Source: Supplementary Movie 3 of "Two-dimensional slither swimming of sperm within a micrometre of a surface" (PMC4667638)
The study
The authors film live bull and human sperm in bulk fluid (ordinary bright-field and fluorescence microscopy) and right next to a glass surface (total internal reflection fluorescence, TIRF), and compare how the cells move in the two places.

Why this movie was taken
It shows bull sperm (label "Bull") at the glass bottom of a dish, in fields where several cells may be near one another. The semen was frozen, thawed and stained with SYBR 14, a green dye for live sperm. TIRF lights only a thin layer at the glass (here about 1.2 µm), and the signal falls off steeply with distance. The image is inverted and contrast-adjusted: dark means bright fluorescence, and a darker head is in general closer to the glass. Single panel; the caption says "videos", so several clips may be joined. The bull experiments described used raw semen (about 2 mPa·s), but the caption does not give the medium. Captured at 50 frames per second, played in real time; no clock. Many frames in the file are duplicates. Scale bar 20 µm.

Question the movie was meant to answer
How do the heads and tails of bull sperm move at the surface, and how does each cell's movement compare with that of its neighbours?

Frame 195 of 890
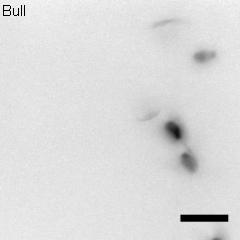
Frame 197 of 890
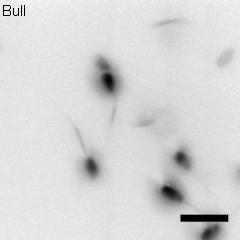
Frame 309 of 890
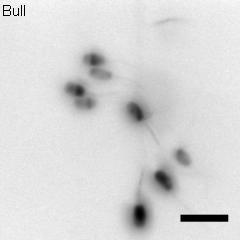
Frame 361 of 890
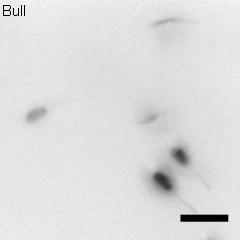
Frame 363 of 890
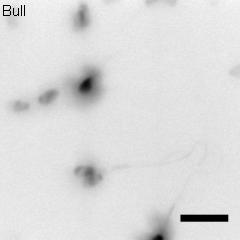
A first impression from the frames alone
One sperm probably swims most of a loop around the attached pair; the 'lone follower' may not belong to the group. Seen: a dark head heads down-right (197-203), then right below the attached pair (229), then upright to their right (254-280), then up-left (305-309), then left and slightly down (330-361). The steps between sampled frames are similar and match about 35-50 µm/s, and the tail trails the expected side in the frames where it shows. Inference: these are one cell turning through well over 180 degrees. The notes treated the late part as a follower that shares the group's heading. If so, that shared heading was a momentary coincidence on a circular track, not following.

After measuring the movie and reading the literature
The looping sperm is two different sperm
The sperm that seemed to loop around two stuck neighbours is really two cells: one swims out of the bottom of the picture while another, already visible 16-21 µm away, swims in, goes up past the stuck pair and curves left behind a passing group.

First, what failed: the proposed loop did not survive tracking, and a simple circular track for the remaining cell did not pass a prediction test.

The first reader joined a dark sperm head at lower left (frame 197) to the lone cell that trails a group of four at the end of the clip (330-361), and proposed one sperm looping around two attached cells. The stated refutation was tracking that shows one cell leaving and another entering. The frames show that, in the one event there is.

Cell A swims down-right, passes below the attached pair at about 229 and keeps its overall course, -47 deg at the start and -46 deg at the end. It reaches the bottom edge by 241-243, slides right along it and is gone by about 257, its tail a little later. Cell B is already there: its head pokes up from the bottom edge near x 207 from about 219-225 and rises under the scale bar. Both are visible together for about 30 file frames, 16-21 µm apart in all five frames with both tracks. The stills at 229 and 254 straddle this handover and the scale bar hides part of B, so the error is understandable.

B is the true follower. It goes up, passes across the upper attached sperm at about 259-287 and turns 116 deg counter-clockwise over a 106 µm path. The attached cell stays where it was.

The reader's second idea, that the shared heading was a coincidence, partly survives. B came from below, the group from the right edge. B's heading passes through the group's and goes on to about 212 deg, whereas the last visible group cell heads about 154 deg at 345. Against this, the gap was steady at 22-27 µm during 301-333, and circles fitted to B's early path miss its end by 31-55 µm, although those fits are loose. I put independent curving at 0.6. Cause is untested.

None of this is new. The paper reports that over 74% of bull sperm at the glass curve counter-clockwise (Fig. 4a). My automatic tracks agree in Movie 1 (11 counter-clockwise, 1 clockwise, of 21) but only weakly in this movie (9 to 5, of 24). Fig. 6c shows four synchronized bull sperm resembling this group, with no fifth member. Circular paths of non-rolling bull sperm are known elsewhere (PMC8387022).

Verdict: the loop is a mistaken identity between two sperm; what remains is one curved track of a common kind.

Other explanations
1) One cell loops through well over 180 deg (the first reader's reading): excluded, because A and B are in view together 16-21 µm apart and A is still at the bottom edge when B is level with the pair. Probability <0.02.
2) B is steered by the group, its wake, the attached cell or the crossing cell D: for it, the lag is nearly constant at 22-27 µm for about 34 file frames; the late fit is tighter (42 µm, block bootstrap 29-179) than the early one (117 µm, 23-607), ranges that overlap; and early circles fail to predict the late path. Against it, B enters elsewhere and its heading overshoots the group's. About 0.4 for some steering by any neighbour, less for following as such.
3) B swaps identity with the attached sperm at 271-287: unlikely, the attached head reappears in place and orientation. It would not rescue the loop.
4) Splice, duplicates or drift: no jump in frame difference at the A-B handover, and the attached pair stays in place.

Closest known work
PMC4667638 (opened, source): nearest; same CCW bias and group of four; does not discuss these two cells. PMC8387022 (opened, passages): non-rolling bull sperm swim in 2D circles set by flagellar asymmetry; a possible cause of B's curve, but other media and no group. PMC5466690 (opened, passages): bull sperm join and leave clusters in viscoelastic fluid and swim individually in Newtonian fluid; different medium and scale. PMC9535079 (abstract opening only): individuals swim into and out of clusters. Left as new: nothing established.

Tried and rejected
One-cell loop: refuted by simultaneous presence. B on one constant circle: not supported, since early-fit circles miss the end by 31-55 µm. Splice or drift at the handover: none seen. Automatic blob linking failed in the crowd of clip 2: only 3 tracks survived, none of them B in full, so it was not used for B. Speed rests on the file rate: 0.83 µm per file frame for B is 41 µm/s at 50 frames per second, below the paper's mean VAP of 59 +/- 11, and 83 at 100; Movie 1, whose clock gives 0.02 s per frame, has a median of 0.84 µm per frame, which supports 50. No tail-beat phase test between B and the group was made: tails show only in part of the frames.

